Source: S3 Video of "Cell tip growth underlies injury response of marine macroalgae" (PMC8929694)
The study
The authors cut the thalli of many red, brown and green seaweeds, follow what happens at the cut sites, and film four species at cellular level.

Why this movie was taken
It is one of the live recordings of the green alga Cladophora albida, collected from the shore and kept in the laboratory (no genetic modification). Its thalli are branched filaments one cell wide, and each cell has multiple nuclei. Thalli were cut into pieces under 2 mm, incubated for 30 min with Hoechst 33342, which stains both DNA and cell walls, and injected into a microfluidic device 15 µm high. Lower panel: Hoechst fluorescence, single-plane spinning-disc confocal, 405 nm laser, 40x lens, 23°C. Upper panel: the same field in what appears to be transmitted light (not stated in the caption). The printed clock runs from 0 to 900 min; frames are roughly 10 min apart. Scale bar 20 µm.

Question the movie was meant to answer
How do the cells near the cut, and their contents, behave in the hours after severing?

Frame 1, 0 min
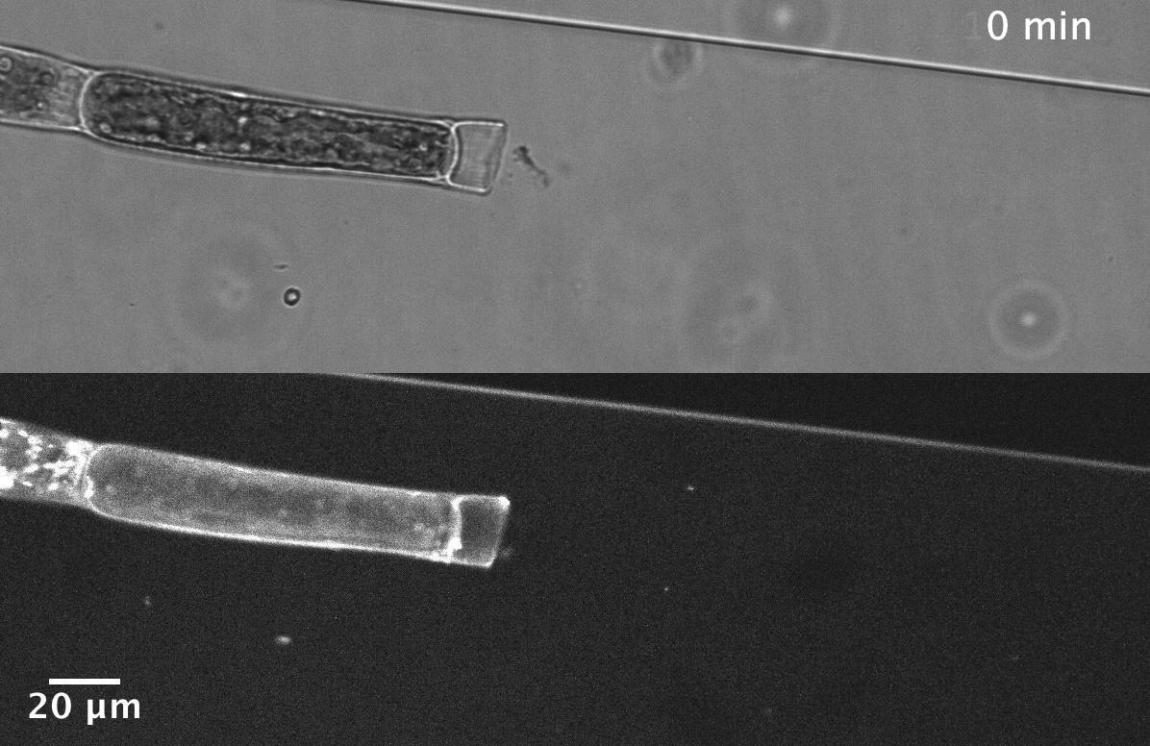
Cladophora albida builds its thallus from single-file, multinucleate cells. Each is a tube of stiff, cellulose-rich wall, and in this genus a thin layer of cytoplasm, with a net-like chloroplast and many nuclei, normally lines a large central vacuole. Turgor presses that layer against the wall. Cross walls divide the filament into compartments, so a cut should empty the cell it opens while its neighbour stays sealed and could resume growth. The movie tests what that neighbour does with its wall, chloroplast and nuclei once it has become the filament's end.

The severed cell is already lost: only a short, open-ended stub of wall remains, clear in transmitted light and outlined by Hoechst, with a little debris outside that may be spilled contents. Behind it, the neighbour looks intact, its dark, granular contents filling the tube right up to a cross wall that bows slightly toward the stub, as turgor would cause. Its nuclei are probably the faint spots within the diffuse Hoechst signal. The next cell inward looks different, with paler, uneven contents and intensely stained clumps; it may be damaged and taking up more dye, but one frame cannot settle this. No outgrowth is visible yet. Zero marks the start of filming, at least the 30 min staining period after cutting.

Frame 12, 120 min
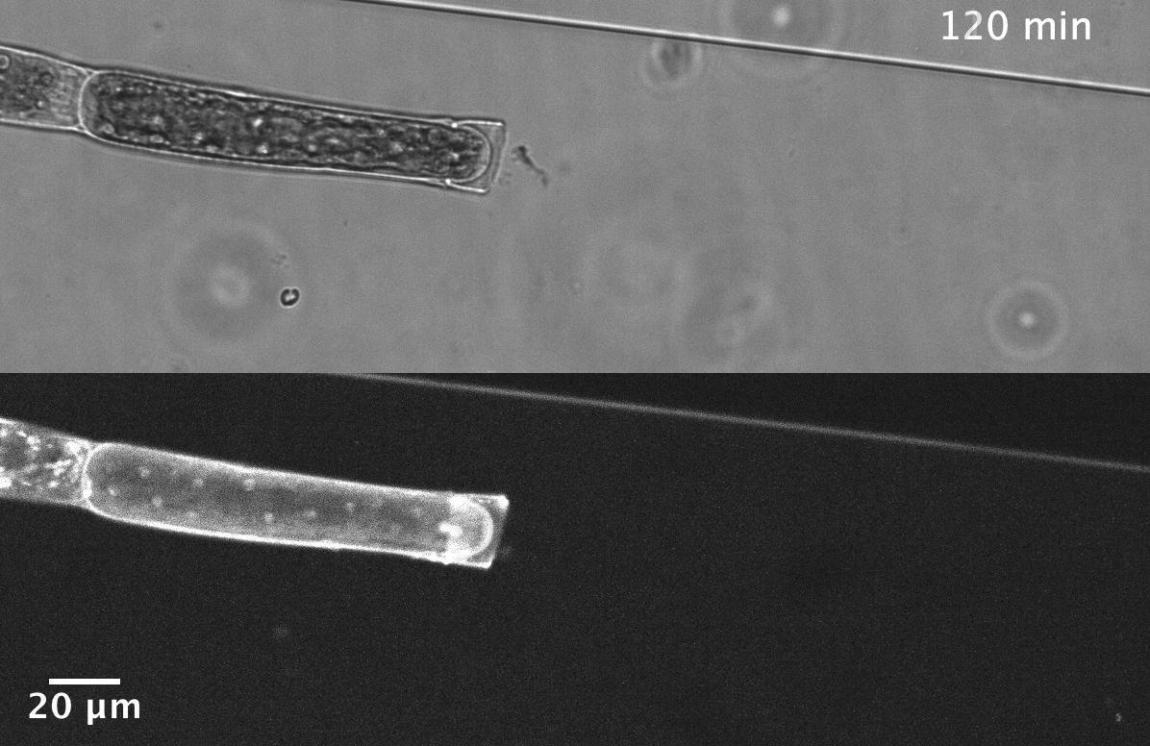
The intact neighbour is turning its exposed cross wall into a new growing tip. That wall stays nearly flat for about 20 min, so the bow noted earlier was slight at most. By 40 min it bulges into the dead stub, then advances steadily as a dome, about 10 µm in total or roughly 6 µm/h, most of the way to the stub's open end. The chloroplast-rich contents follow, leaving a thin clear cap. The side walls and inner septum hold their place, so expansion is confined to the cut-facing end.

Turgor, no longer opposed by the lost cell, probably drives this, but the lag and steady advance suggest gradual wall loosening and synthesis rather than simple elastic bulging. Hoechst marks the dome's rim and leaves a bright collar at the old wall junction, though it cannot distinguish new wall from stretched old wall.

The nuclei now stand out as spaced spots, probably through dye uptake or fading background. They are already drifting toward the new tip, in a gradient: those in the half nearest the cut, and chloroplast granules beside them, move about 7–10 µm from roughly 30–40 min, almost as far as the dome, while the rearmost move about 1 µm. The cytoplasm is therefore drawn forward from the start of outgrowth. The next cell inward shows no sign of recovery.

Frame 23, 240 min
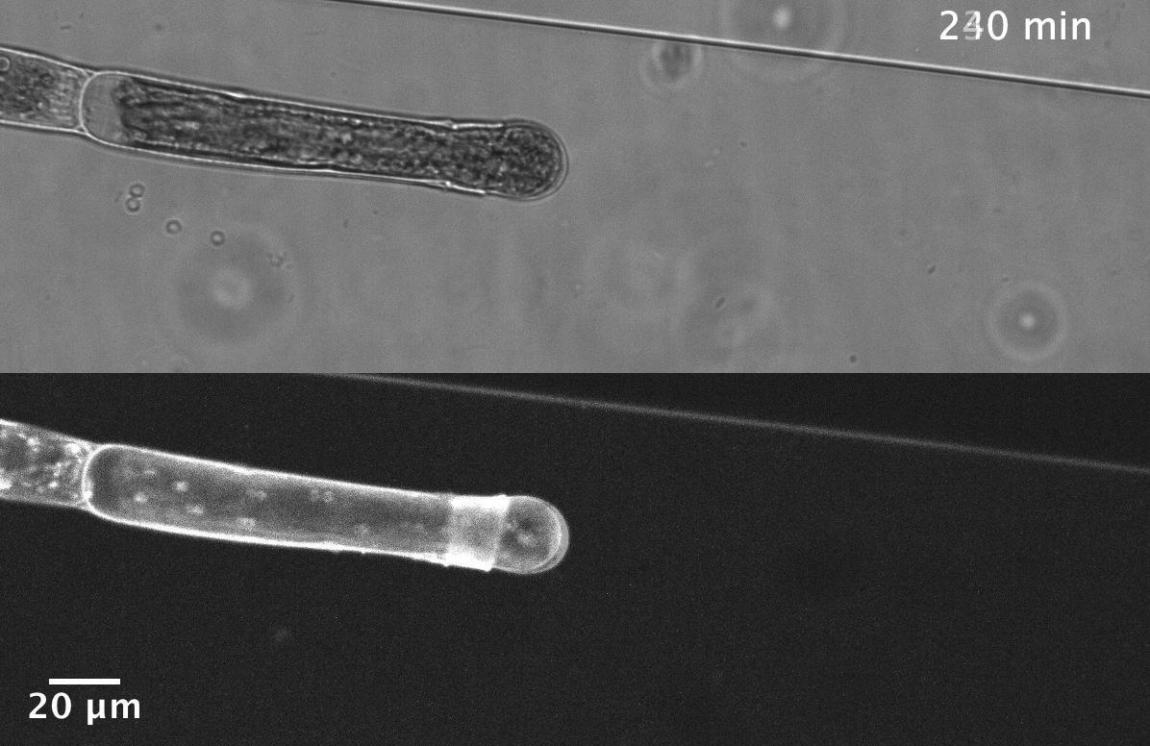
The regenerating cell has broken out of the dead stub and is lengthening by tip growth. Its dome clears the stub's open end around 150–160 min and advances about 23 µm over these two hours, at a fairly even 11–12 µm/h, roughly twice its speed inside the stub. Once free, the tip widens slightly beyond the stub, suggesting the old wall had been confining a pliable new one. The Hoechst collar now spans the stub's length, so it probably marks old wall overlapping the cell's new wall.

The forward drift of the contents has strengthened and reached the rear. From about 130 min the chloroplast-rich layer draws away from the inner septum, leaving a clear zone about 10 µm long by now, probably vacuole, while the apex packs densely. Nuclei near the rear, which had hardly moved before, travel about 8–9 µm, those mid-cell about 25 µm, keeping up with the apex, and one bright group enters the dome. This graded shift suggests cytoplasm stretched or transported toward the apex, likely along the cytoskeleton. Some nuclei look paired, but successive time points are blended in these frames and would double any moving spot, so this is not evidence of division.

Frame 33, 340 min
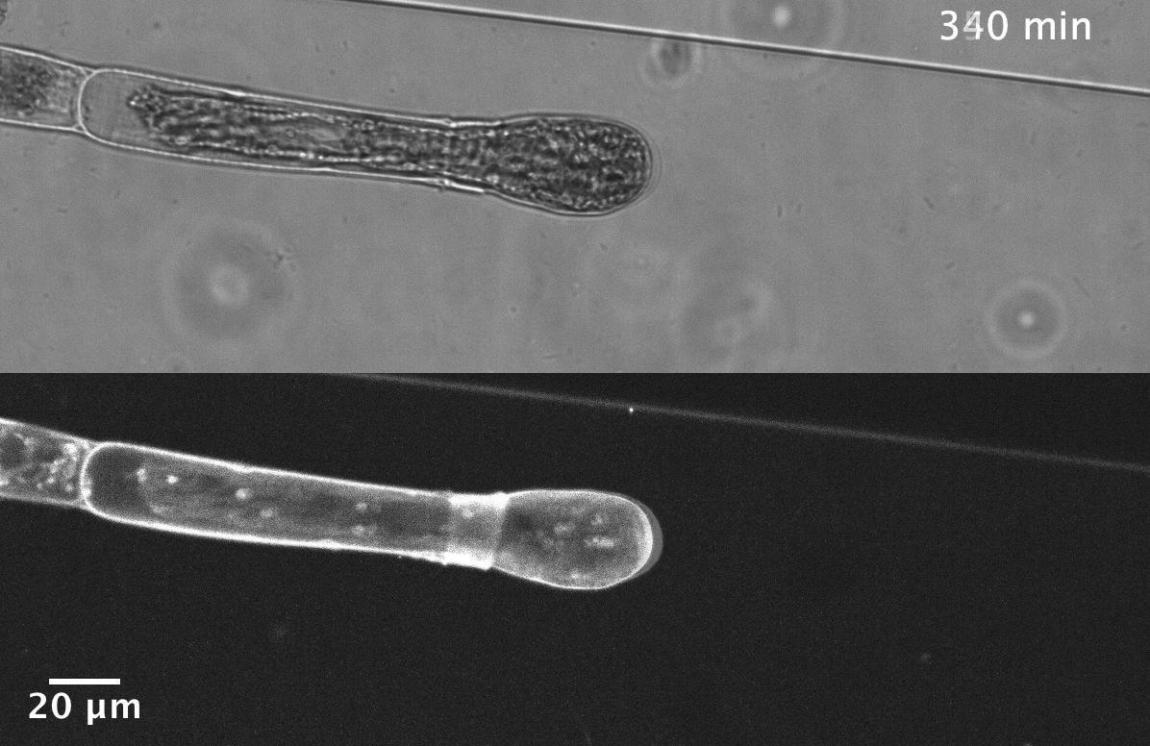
The regenerating cell has sped up and is building a club-shaped tip. The apex advances about 26 µm in 100 min, reaching roughly 16 µm/h against 11–12 before, and the new part swells to about 28 µm across while the stub keeps its neck near 21 µm. The soft wall is thus probably yielding sideways as well as forward, though flattening in the 15 µm deep chamber could add width.

The cell still supplies its tip from existing contents. The chloroplast layer retreats further, widening the clear rear zone to roughly 15 µm, and a lens-shaped gap opens in it mid-cell from about 280 min and lengthens, probably vacuole filling the added volume. Nuclei pass through the neck, and those in the bulb rise from two or three to at least six; transport contributes, and no nucleus is clearly seen dividing, though one plane could miss it.

The faint layer ahead of the bright apical rim is the next time point blended into the same frame, so it is the tip's advance rather than a separate, weakly stained wall. The inner cell stays clumped, and the septum bows toward it as it has since the start, consistent with turgor having already been lost there.

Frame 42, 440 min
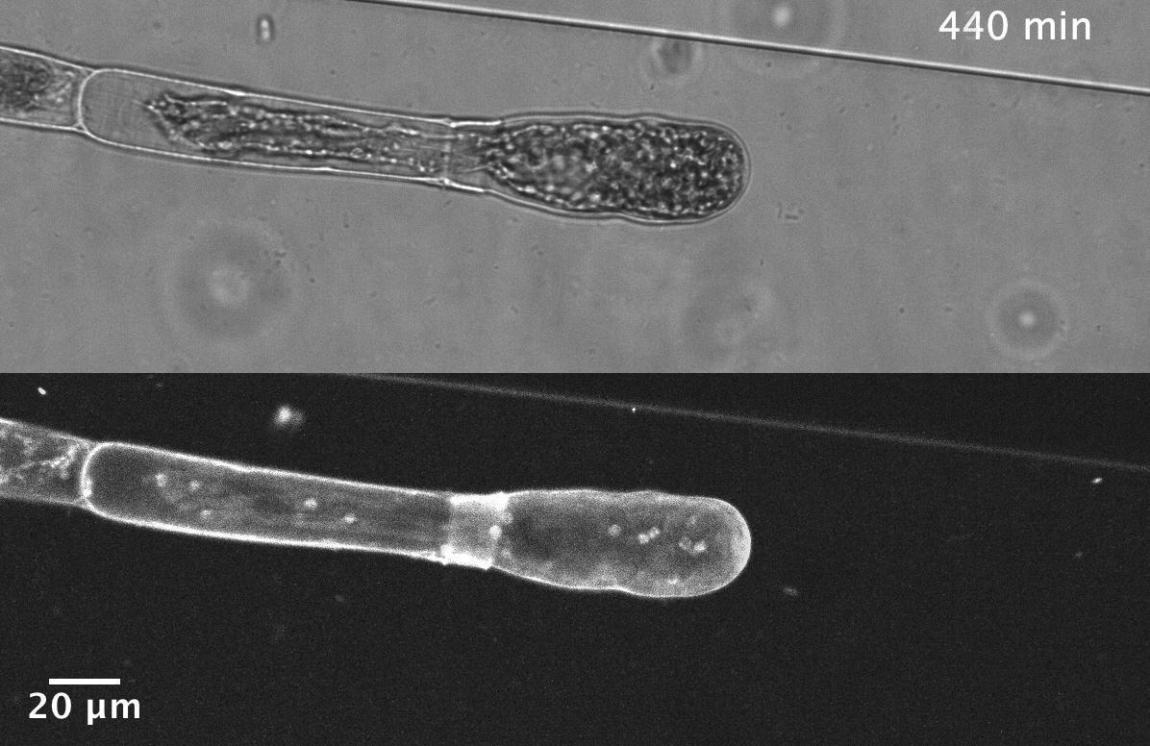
The regenerating cell is now extending its club into a cylinder and drawing cytoplasm into it. The apex advances about 27 µm at a steady 16 µm/h. A shallow waist and, ahead of it, a new shoulder appear on the flanks from about 400 min, although the advance never falters; they probably record the yielding zone narrowing and then spreading sideways again rather than a pause in growth. The new part is now about 30 µm across.

Nuclei in the tip keep their distance from the apex and still number about six or seven, so there is no evidence of division. A group behind the neck moves about 38 µm, outrunning the apex, while the rearmost move only 5–6 µm. Active transport or streaming is therefore likelier than stretching alone. The chloroplast packs into the tip and thins to strands at the neck, probably as vacuole fills the space.

The inner cell is deteriorating rather than recovering: its stained clumps draw together and pull back from the septum, leaving clear space behind it.

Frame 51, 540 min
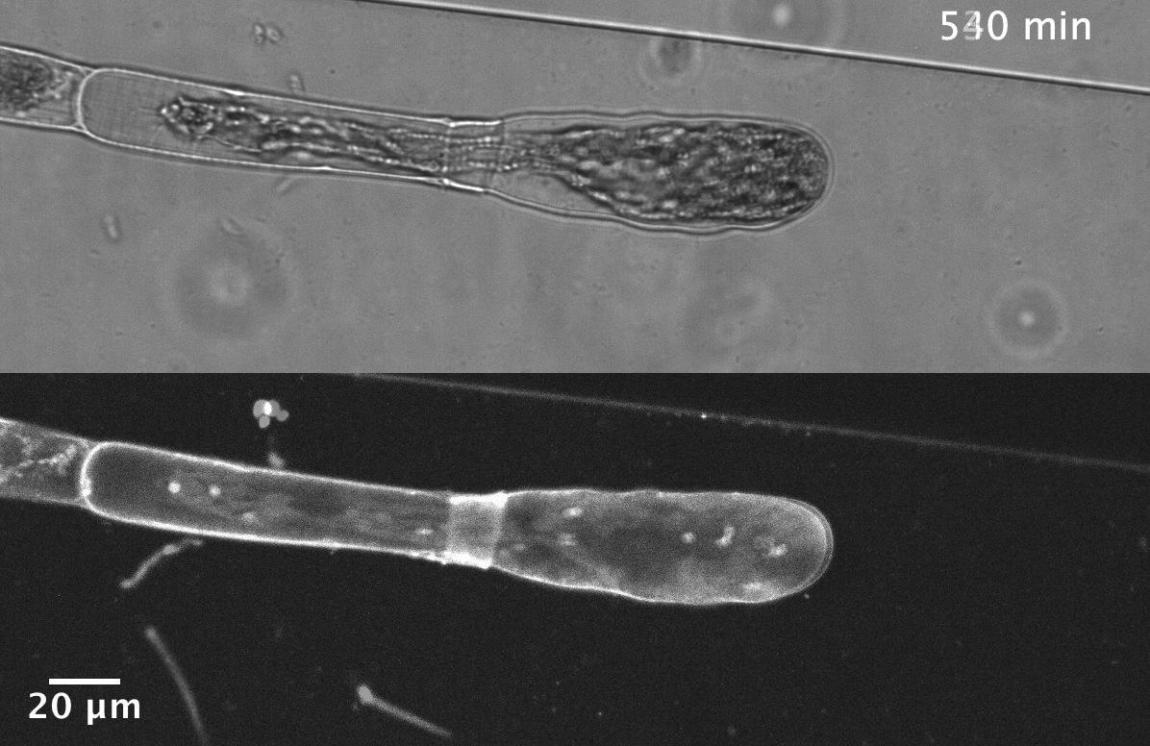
The regenerating cell keeps elongating at its tip while its chloroplast and nuclei shift forward from the older parts. The apex gains about 23–24 µm, at roughly 15 µm/h until about 510 min and then nearer 12 µm/h, a mild easing rather than a pause. The earlier waist stays roughly in place on the flank as new wall forms ahead of it, showing that growth remains apical.

The nuclei travel at graded speeds: those near the tip keep their spacing from the apex, mid-cell ones also move about 20 µm, and the rearmost only 4–7 µm. Two or three clear the neck, so transport alone explains the higher count in the new part; no division is evident.

From about 480–490 min the chloroplast tapers away from the base of the new part, leaving clear flanks, and its granular texture becomes lengthwise strands linked through the neck. Vacuole probably fills the vacated space while cytoskeletal tracks draw the strands forward. The clear zone at the septum reaches about 20 µm, and the inner cell remains clumped.

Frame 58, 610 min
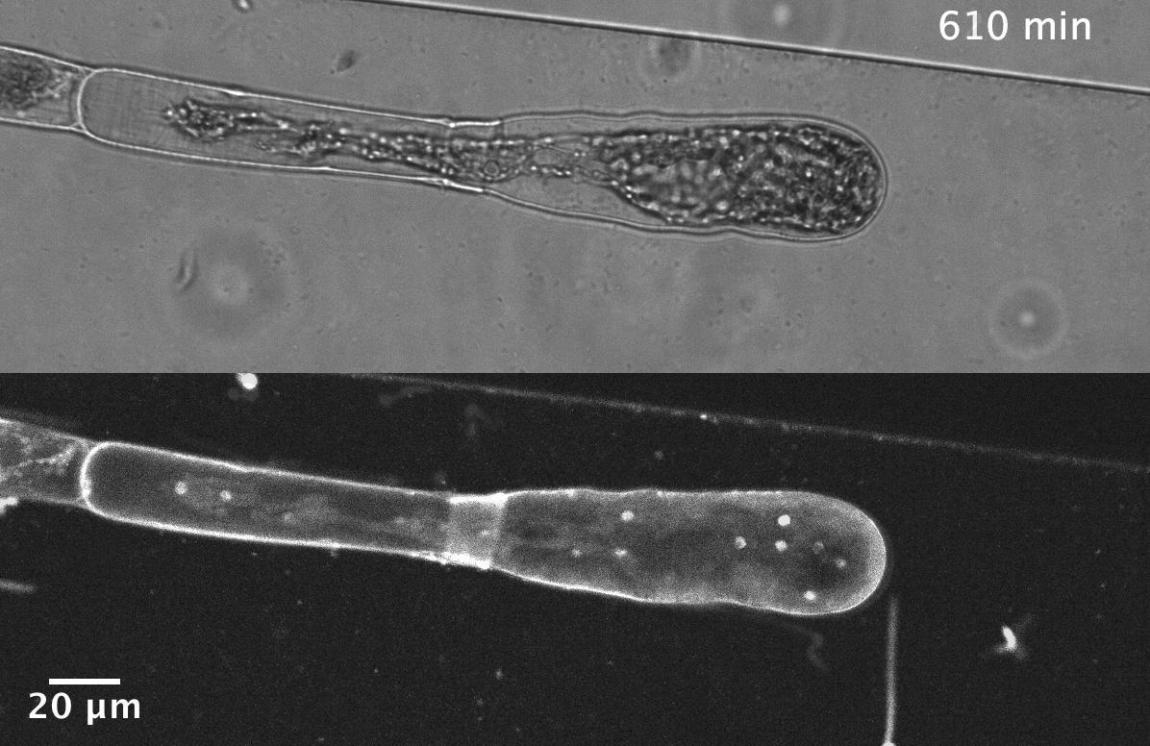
The regenerating cell is carrying most of its tip cytoplasm forward as one coherent body. Its apex gains about 15 µm, at roughly 14 µm/h at first and then about 11 µm/h. A second shallow waist now shows on the flank, with a rounded shoulder ahead of it. This mild easing may have helped form it, but the first waist formed without one, so a shift in how widely the dome yields is the likelier cause.

Six nuclei near the tip and three nearer the base of the new part all advance by about the apex's distance, keeping their spacing while the flank wall stays put. They are therefore not carried by expanding wall; cytoskeletal linkage is likely. The rearmost pair moves only 2–3 µm. Around 600 min every nucleus in the new part resolves as a single compact spot, so division remains unsupported.

The chloroplast follows, packing toward the apex and thinning at the neck to looping strands, probably as vacuole occupies the cleared base.

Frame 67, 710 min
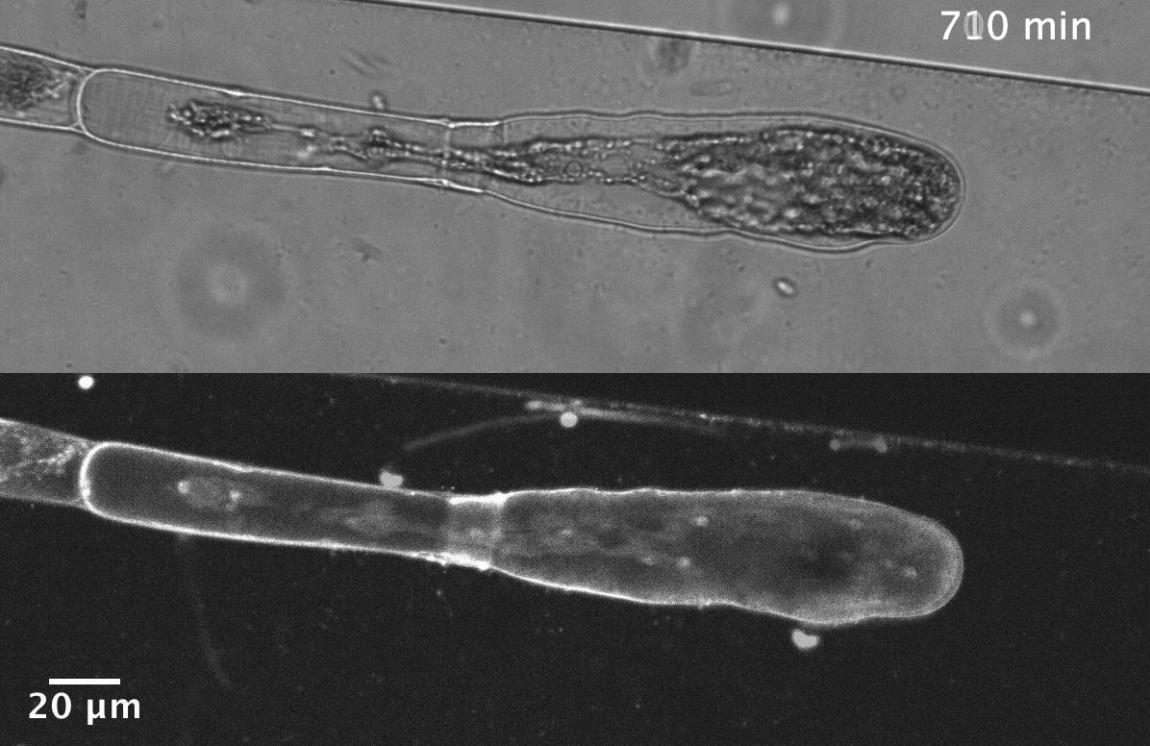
The regenerating cell keeps advancing, but its tip is now reshaping toward a narrower, off-centre dome. The apex gains about 22 µm, averaging 13 µm/h. From about 640 min the front becomes lopsided, then one flank is left as a pronounced shoulder while a dome about 30 µm wide extends beyond a bulge of about 36 µm. The zone of yielding wall has probably contracted and shifted slightly; the advance holds near 14 µm/h until about 690 min, so the shoulder records where the wall yields rather than a stop in growth.

The chloroplast body's rear edge moves about 20 µm, keeping pace with the tip. Traceable nuclei near the apex and at the base of the new part advance similarly, whereas the rearmost pair moves only 1–3 µm. That pair lies beside a compact chloroplast clump now joined to the front by thin strands, suggesting the rear cytoplasm is poorly coupled to forward transport.

Nuclear Hoechst spots near the tip dim and fewer are distinct, but frame blending, bleaching or focus could explain this; nuclear loss is not shown.

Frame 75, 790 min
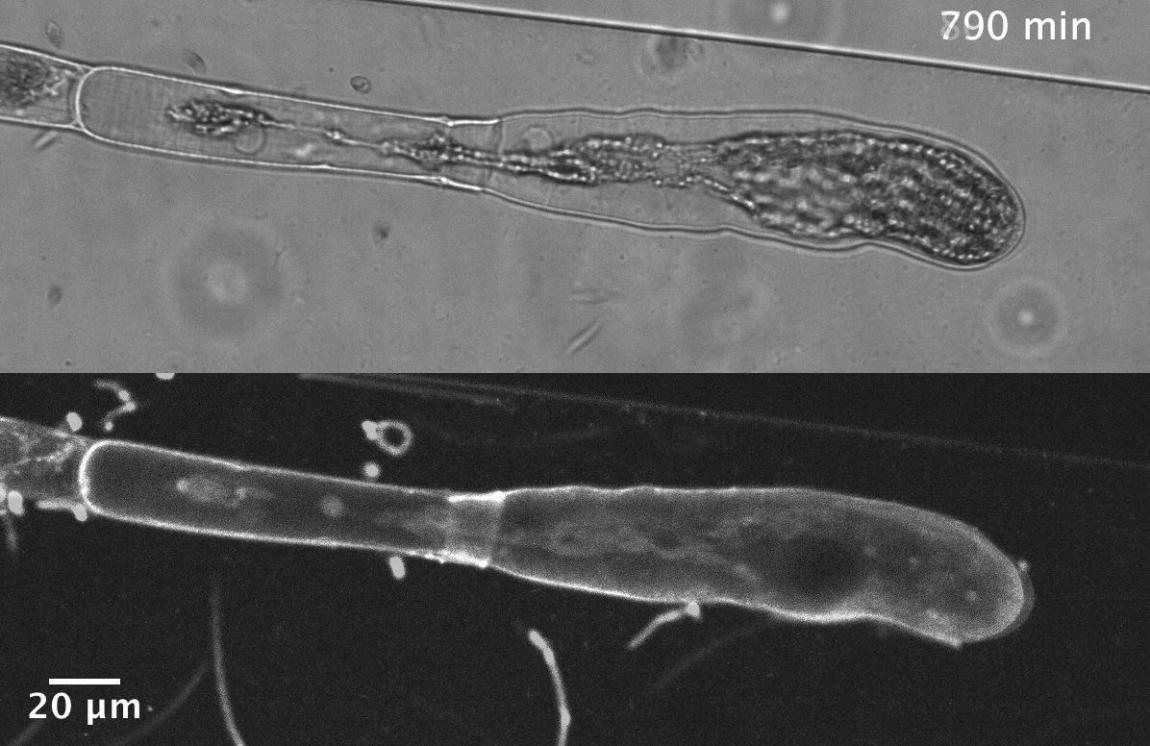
The regenerating cell is turning as it grows, because its zone of yielding wall has shifted toward the flank with the shoulder. The front blunts by 720 min, skews to that side by 740 min and then advances obliquely, leaving a shallow notch behind the dome. The apex gains about 19 µm, averaging 14 µm/h: it eases to about 10 µm/h while the front is blunt and recovers to about 15 µm/h once the new course is set, so steering costs speed only briefly. The cue is unknown, and no contact with an obstacle is visible.

The tip nuclei follow the turn and keep their spacing from the apex, while those at the base of the new part lag, gaining roughly 10–15 µm. A Hoechst-dark patch stays put as a nucleus moves out of it, so it probably reflects wall lying far from focus in the widest region. A mid-cell chloroplast clump moves about 15 µm into the neck, while the rearmost stays put, tethered by a thinning strand.

Five or six tip nuclei are distinct again from 720 to 760 min, so the dimming noted earlier was not nuclear loss.

